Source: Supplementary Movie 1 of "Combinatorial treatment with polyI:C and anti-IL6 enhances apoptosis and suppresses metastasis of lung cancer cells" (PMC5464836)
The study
The authors treat human non-small cell lung cancer lines with polyI:C, a synthetic double-stranded RNA that is an agonist of the receptor TLR3, and test survival, growth, motility, migration and invasion, with or without blocking IL6, JAK2 or STAT3.

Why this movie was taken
It is part of the scratch wound assay of cell motility. Cells grown in a 96-well plate were scratched with a pin wound-making tool, then given PBS (control) or polyI:C at 10 or 50 µg/mL and imaged live in an IncuCyte system, stated as every 30 min for 24 h. The caption covers A549 and NCI-H292 cells; nothing in the frames says which line or treatment this clip shows. Single panel, grey transmitted-light image with no fluorescent marker described. The solid blue overlay lies over the scratch gap and is probably the analysis software's wound mask; the paper does not explain it. The printed clock runs from day 0, 0:00 to day 1, 0:00. Scale bar 300 µm; field 1.43 x 1.83 mm.

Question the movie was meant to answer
How do the wound edges and the width of the gap behave over 24 h under the condition filmed, for comparison between untreated and polyI:C-treated cells?

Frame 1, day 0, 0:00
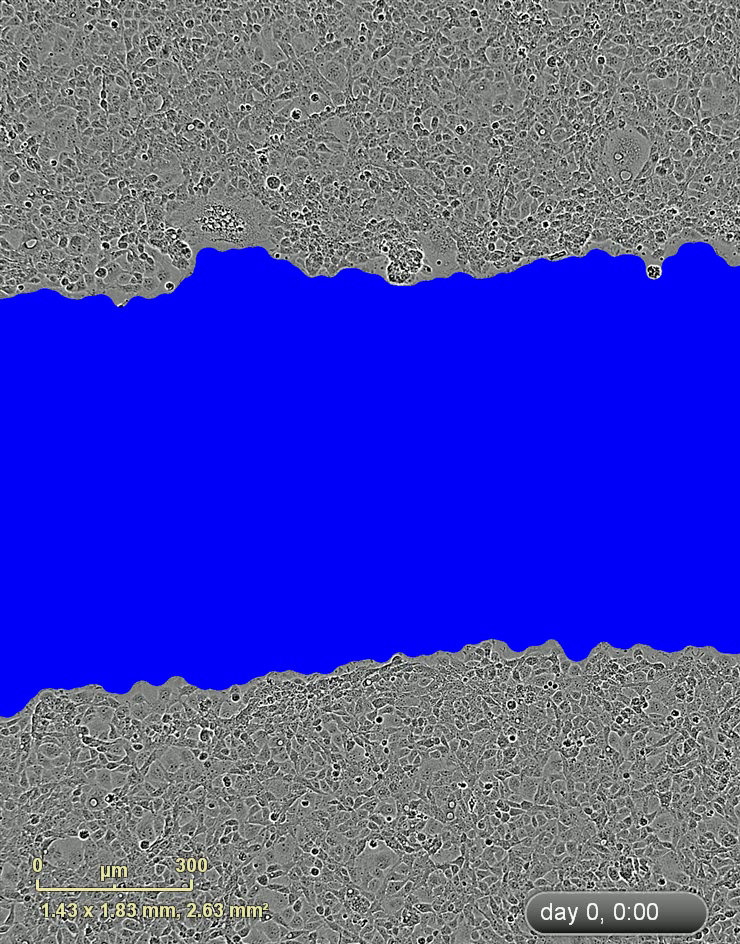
The system is a confluent sheet of human lung cancer cells, freshly cut so that two edges face bare plastic. In such carcinoma monolayers, losing neighbours frees edge cells from contact restraint; they typically polarise through Rac and PI3K signalling, push out actin-rich lamellipodia, grip the substrate through integrins, and pull on followers through whatever junctions they retain. The experiment asks whether TLR3 activation by polyI:C changes this motility, possibly through secreted IL6 signalling via JAK2 and STAT3. Proliferation could also help fill the gap over 24 h, so closure alone will not isolate migration.

At time zero the cells have not visibly begun to invade: both fronts are scalloped but broadly parallel, leaving roughly 700–800 µm between them, with the mask hiding any fine protrusions or remnants inside. Behind them, the cells are tightly packed and polygonal, with scattered rounded cells that could be dividing, dying or loosely attached. A few very large, spread cells, one at the upper margin with a granular centre, are probably polyploid or senescent-like. The refractile clump and single round cell on the upper edge are probably cells dislodged by the pin. Neither the line nor the treatment can be read from this morphology.

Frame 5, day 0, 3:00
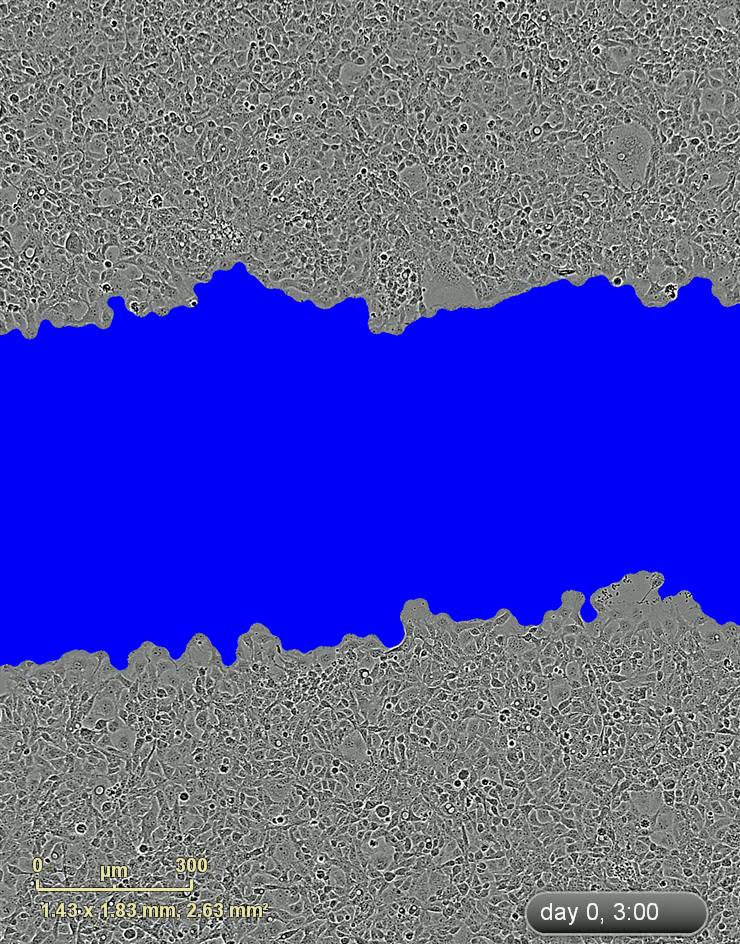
Both edges are now migrating into the wound, and they respond quickly: the fronts have visibly moved by 45 min and keep going without an obvious long lag. Each has gained roughly 50–100 µm in 3 h, narrowing the gap to about 600–650 µm. That is too fast for division to be the main driver, so spreading and crawling probably dominate. The sheet follows without opening large holes, suggesting cells keep their contacts as they move.

The once gently scalloped fronts have become lobed, as edge cells extend broad, smooth lamellae, probably by Rac-driven, Arp2/3-branched actin growth. On the lower front, a very large, flat, granular cell comes into view ahead of its neighbours after 1.5 h; its sudden appearance may partly reflect the mask uncovering a thin lamella. The refractile clump flattens and its front spreads forward, while the round cell is carried along with the edge, so both are attached rather than simply loose debris.

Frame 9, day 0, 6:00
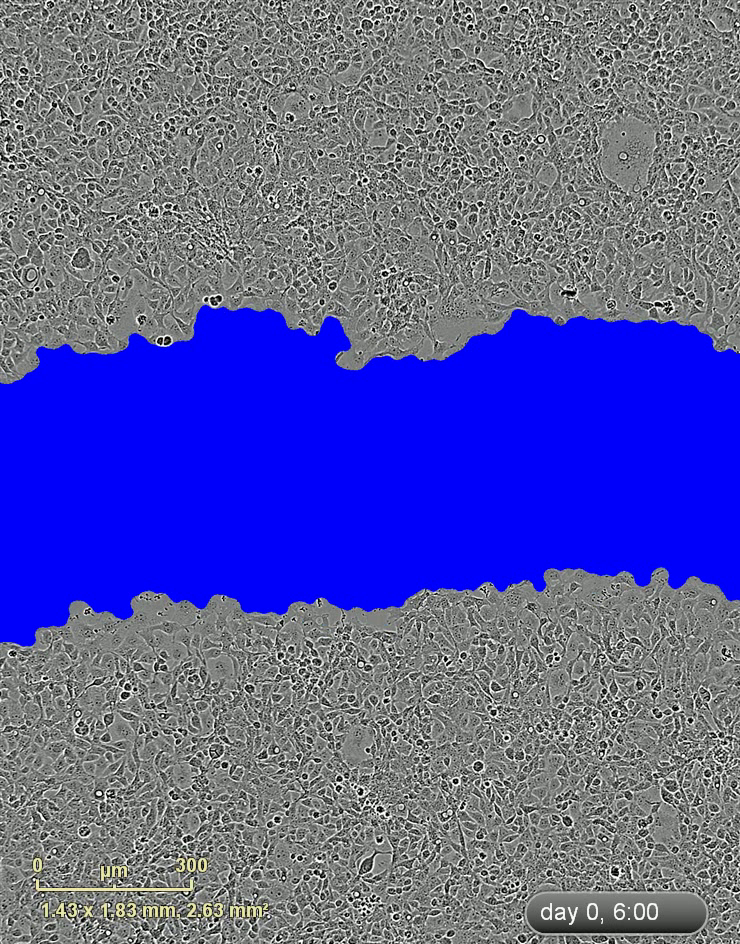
Both fronts keep migrating at a roughly steady pace, bringing the gap to about 500 µm, so the response is not just the first burst of spreading after wounding. Each gains about 60–65 µm. The lower front moves mainly by filling its recesses: the large, flat cell that led at 3 h gains little ground while its neighbours catch up, so it is not a lasting leader. Thin fingers on both fronts are likewise absorbed within an hour or two, although flickering mask detection exaggerates some of this.

The giant cells at the upper margin behave differently. The flat one beside the former clump rides forward with the front. The coarsely granular one in the recess is overtaken: since wounding its centre has shifted only about 30–40 µm while the front there has moved over 100 µm, and smaller cells now fill the space ahead of it. Elongated cells fan around its granular body, probably streaming past it under traction from the edge. A third giant, over 200 µm deep, barely shifts but spreads wider. Front rows therefore probably crawl and flatten rather than the whole sheet sliding.

Bright paired round cells newly seen near the upper front could be late mitoses or dying cells, too few to explain closure.

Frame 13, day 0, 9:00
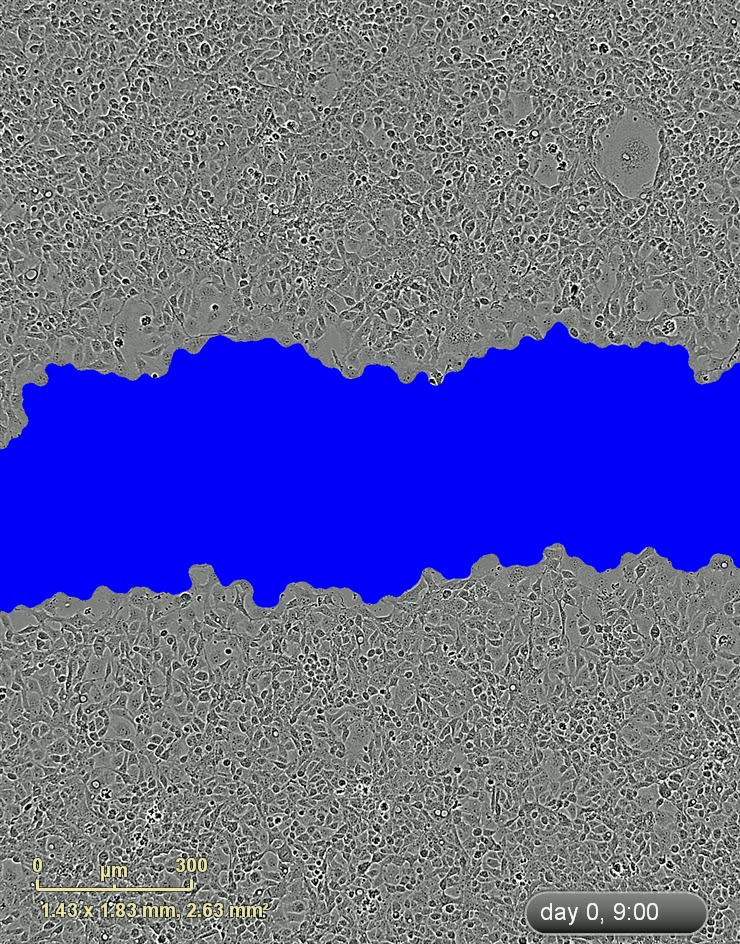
Both fronts keep migrating, bringing the gap to about 420 µm. Closure is easing, from roughly 40 to just under 30 µm/h. The upper front gains about 50 µm on average, the lower somewhat less.

Leadership differs along the wound. At one end of the upper front, a group of joined cells pushes forward at every time point, gaining over 100 µm, probably through sustained Rac-driven protrusion with followers held by junctions. Midway along the lower front, a lobe extends, sinks back and reappears, more like protrusion–retraction cycling. The deep giant cell stays in place but keeps spreading, to about 125 µm across from roughly 90 µm at wounding, so cells behind the margin may flatten as the sheet is pulled forward.

The two bright clusters at 6:00 part ways. One pair settles and flattens by 7:30, favouring late mitosis and respreading. The other shrinks to smaller bodies by 6:45, then to one dark body lying over flat cells until 9:00, so a dying cell or remnant is as likely there. Another dark, granular rounded body nearby also persists for hours.

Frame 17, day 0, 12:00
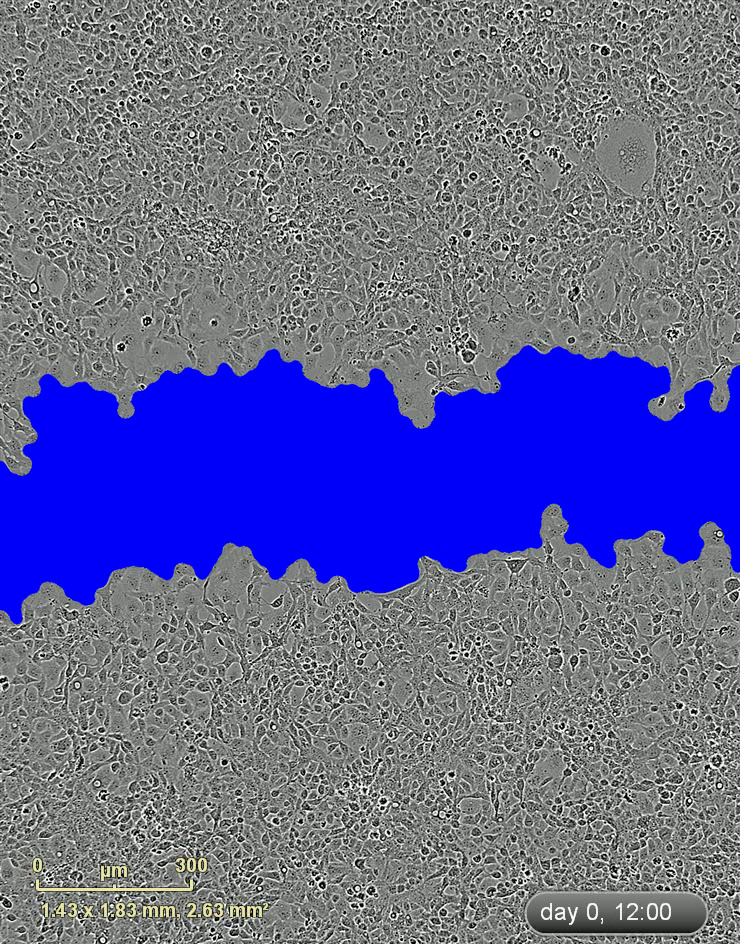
Migration continues but has become uneven: a few small groups push ahead as fingers while the edge between them slows. The average gap falls to about 350 µm, with the narrowest places near 220 µm, and closure slows to roughly 20–25 µm/h, supporting the easing suspected at 9:00.

Midway along the upper front, several joined cells gain about 90 µm, roughly half in the last 45 min. Opposite, a lower lobe advances at every time point and stretches onto a narrow neck. Unlike earlier transient fingers, both persist, suggesting stable front–rear polarity, probably with Rac high at the tip and contractility along the flanks. Between lobes, one lower recess forms a smooth, concave rim and stalls after 10:30, possibly because an actomyosin cable under tension replaces protrusion there; in other epithelia, concave edges favour such purse-string movement and convex ones crawling (PMC12527913).

The giant flat cell that has ridden behind the upper front since wounding rounds up by 10:30, within 45 min. By 12:00 a cluster of smaller rounded bodies occupies its place. Such rapid rounding of an intact, plump cell suits mitosis, and the cluster an abnormal division, although death is possible.

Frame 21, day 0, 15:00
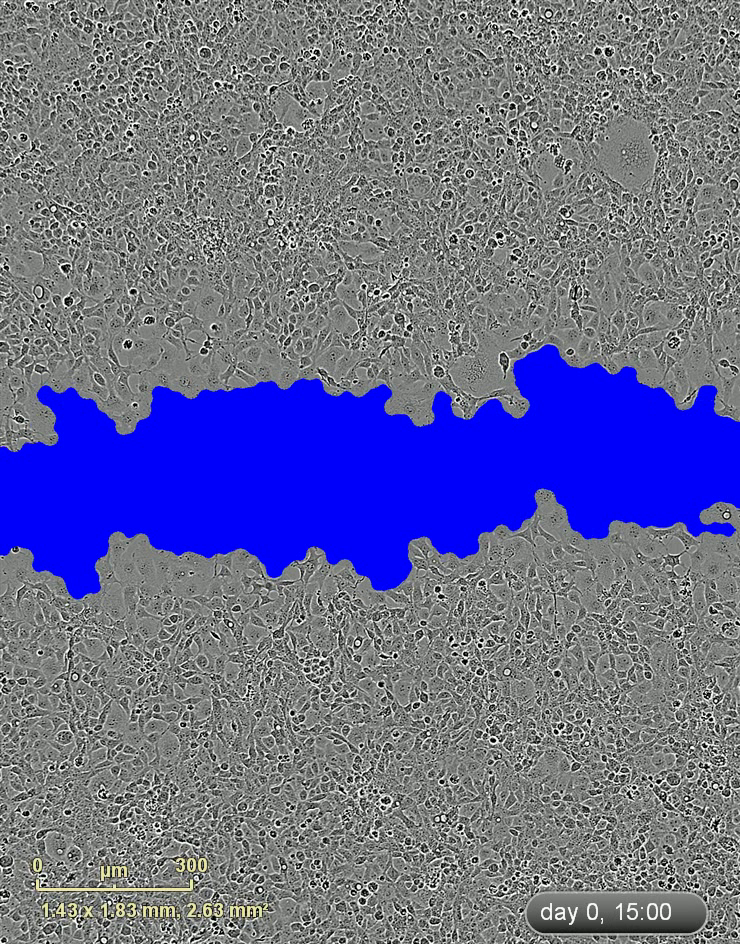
Closure continues without stopping: the average gap falls to about 290 µm, still near 20 µm/h, with the narrowest places around 165–200 µm. The lower front now contributes somewhat more, gaining roughly 35 µm against 25 µm from the upper.

The fingers do not all keep their lead. The upper finger makes no net advance, so the stable polarity suggested for it at 12:00 looks overstated; its brief disappearance at 13:30 is probably a masking effect, since it is back in the same place at 14:15. The group that led one end of the upper front since 6:00 reaches farthest at 13:30, then ends about 45 µm behind its 12:00 position, so even a sustained leader can retract. The lower lobe advances only about 30 µm, with a brief setback, but neighbours fill in its narrow neck and elongated cells fan behind it, probably aligned by traction. The smooth lower recess narrows from one side while its deepest point stays put, consistent with a tensile actin rim.

The rounded cluster at the upper front is replaced by 13:30 by a giant, flat cell with a granular centre. This favours failed division and respreading, perhaps leaving several nuclei, over death.

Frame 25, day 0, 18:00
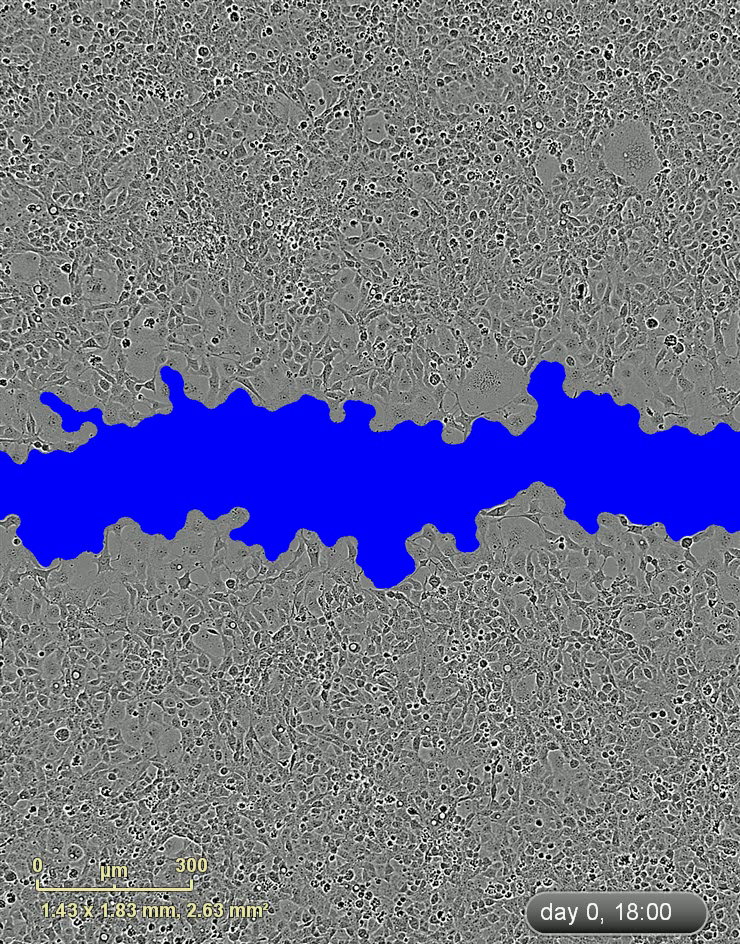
Collective migration is still closing the wound at about 20 µm/h, with the average gap down to roughly 225 µm and the narrowest places near 100 µm. Closure has stopped slowing since 12:00, so edge cells remain motile. The upper front now gains slightly more, about 35 µm against 28 µm below, so the lower front's larger share at 15:00 was temporary.

Cells gain ground mostly by filling recesses. The broad upper recess beside the giant granular cell shrinks to a narrow notch, mainly as cells advance from its far side. The lower lobe's tip moves only about 15 µm while its flank broadens; a stretched, star-shaped cell behind it suggests traction on followers. At one end of the lower front, a cell with a ringed inclusion juts ahead at 16:30 and is gone from view by 17:15, more likely hidden by the mask than withdrawn.

The smooth lower recess again narrows while its deepest point holds, strengthening the case for a tensile rim, although poor local adhesion could also pin it. The deep giant cell barely moves but narrows to about 100 µm across, so neighbours are probably crowding back around it.

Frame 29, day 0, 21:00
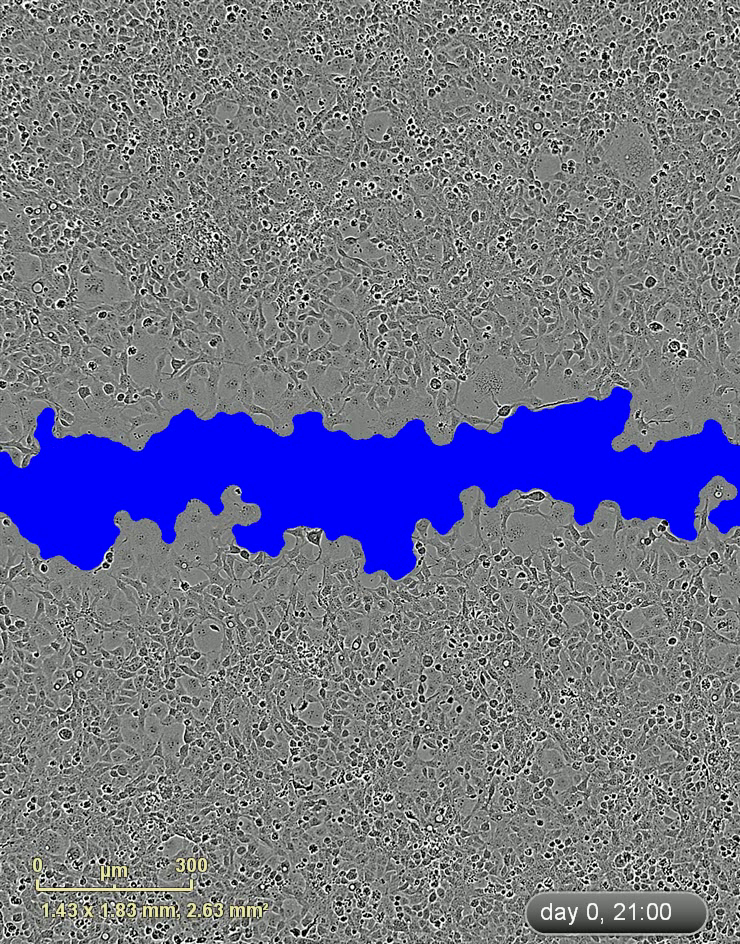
Migration now slows: the average gap falls to about 190 µm, roughly 12 µm/h, so the steady 20 µm/h seen since 12:00 has not lasted. All of this is gained by 20:15, with no net closure in the last 45 min. The upper front supplies most of the gain, about 25 µm, against roughly 10 µm from the lower. Small groups still advance, but in bursts. One upper wedge moves about 60 µm by 19:30, then holds for 90 min, suggesting its protrusion stalls or is balanced by tension from followers.

The notch beside the giant granular cell fills after 19:30, leaving a taut, slanted margin with a stretched cell along it, consistent with contractile bridging. The ring-bearing cell seen ahead of one end of the lower front at 16:30 reappears at 20:15, only about 30 µm farther on, so the mask probably uncovered a cell that had stayed there. At the opposite end, a lower-front cell reaches within about 15 µm of the upper group at 19:30, but no contact persists; it retracts or is masked again by 20:15.

Elsewhere on that front, a star-shaped cell stretches along a recess; by 21:00 small rounded bodies occupy its place, as that wall retreats. Division or death is possible.

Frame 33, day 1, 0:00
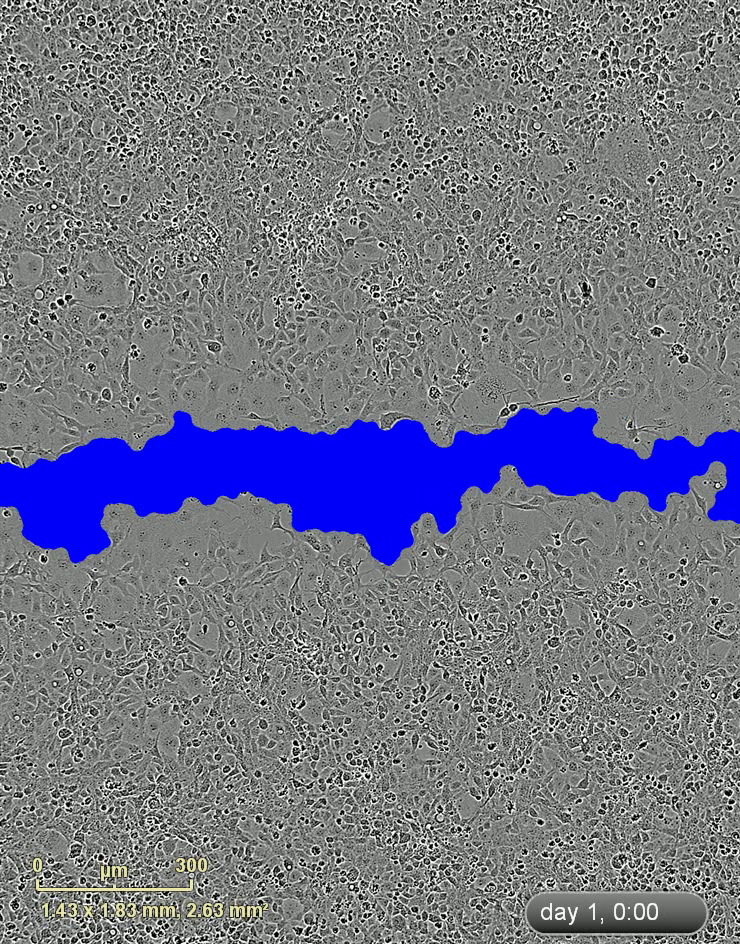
Collective migration continues after a pause: the gap does not change until 21:45, then narrows at about 17 µm/h, so the 21:00 slowdown was not the start of arrest. Over the whole 3 h closure averages about 12 µm/h, much as before. The average gap falls to roughly 150 µm, with the narrowest places under 60 µm and the lower front now gaining more, about 30 µm against 15 µm. Both margins smooth as cells fill recesses instead of extending new fingers, though the lower stays lobed. The pocket beside a mid-wound lower lobe fills, mostly after 22:30, leaving a broad, shared front. The deepest recess narrows to a point, its base moving mostly in the last 45 min, consistent with a tensile rim or local pinning.

A star-shaped cell at that lower pocket becomes a rounded pair by 21:45 and flattens by midnight, favouring mitosis and respreading. The rounded bodies on the other recess wall also give way to flat cells, so division now seems likelier than death there.

At 24 h the wound is about 80% closed and still open. The deep giant cell has moved only about 20 µm, supporting margin-led crawling and spreading, with division a minor contributor. Without a matched control, this clip cannot reveal polyI:C's effect.

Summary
Scratching exposed two free edges in a confluent lung cancer sheet, and its cells closed the gap mainly by collective crawling and spreading. In such sheets, edge cells typically polarise through Rac-driven actin protrusion and integrin adhesion, while junctions pass tension to followers; the movie shows none of these molecules directly. Both fronts moved within 45 min. The average gap fell from roughly 760 µm at 0:00 to 500 µm at 6:00, 350 µm at 12:00, 225 µm at 18:00 and 150 µm at 24 h. Closure ran near 40 µm/h at first, about 20 µm/h from 12:00 to 18:00, then about 12 µm/h, with a pause from 20:15 to 21:45. Edges roughened into fingers and lobes from 12:00. Most leads were temporary: one end group led for hours and then fell back, and neighbours filled recesses, smoothing the upper front by 24 h while the lower stayed lobed. Marginal cells became broad and flat. Of the giant cells, one rode with the upper front, one was overtaken, and one deep in the sheet moved only about 20 µm, so movement faded with depth. A few probable divisions added little to closure.

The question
For the condition filmed, the answer is clear: both edges migrate throughout, each gaining about 300 µm, and the gap closes by about 80% without sealing. The frames at 0:00, 6:00, 12:00, 18:00 and 24 h show fast early closure, slowing, finger formation and late filling of recesses. Widths are approximate because the mask hides thin lamellae and flickers; it hid at least one cell ahead of the lower front for about 3 h. This clip alone cannot give the intended comparison, since neither line nor treatment is identified. Two companion clips of similar-looking cells on the same schedule start at about 730–740 µm and end wider, near 195 and 265 µm (73% and 64% closed). The caption states that polyI:C suppressed closure, so this fastest clip is probably the untreated one of that set. That is an inference from unlabelled single fields, and none of them shows whether IL6, JAK2 or STAT3 take part.

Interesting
Dark, rounded bodies deep in the sheet become roughly twice as frequent by 18:00–24 h, while the margins show no such rise. This could mean crowding, extrusion, mitosis or death; the pattern is fairly clear, its cause uncertain. The two companion clips show a similar late rise, so it is not an obvious mark of one treatment. Caspase-3/7 and membrane-permeability dyes with a nuclear reporter, compared with and without polyI:C, would separate these causes.

The giant flat cell beside the clump at the upper edge rides with the front, rounds by 10:30, becomes a cluster of rounded bodies at 12:00, and a giant flat cell with a granular centre occupies its place from 13:30, persisting to 24 h. Failed division of a polyploid cell is likely, with moderate confidence. Histone and membrane reporters would show whether one cell becomes multinucleate and still migrates.

A smooth recess on the lower front creeps only about 35 µm at its deepest point from 10:30 to 22:30, while the front as a whole gains nearly 100 µm and the recess's sides close. A contractile actomyosin rim, as at concave edges in other epithelia (PMC12527913), or poor local adhesion could explain this; confidence is low. F-actin and myosin imaging, laser cutting of the rim and uniform matrix coating would distinguish them.

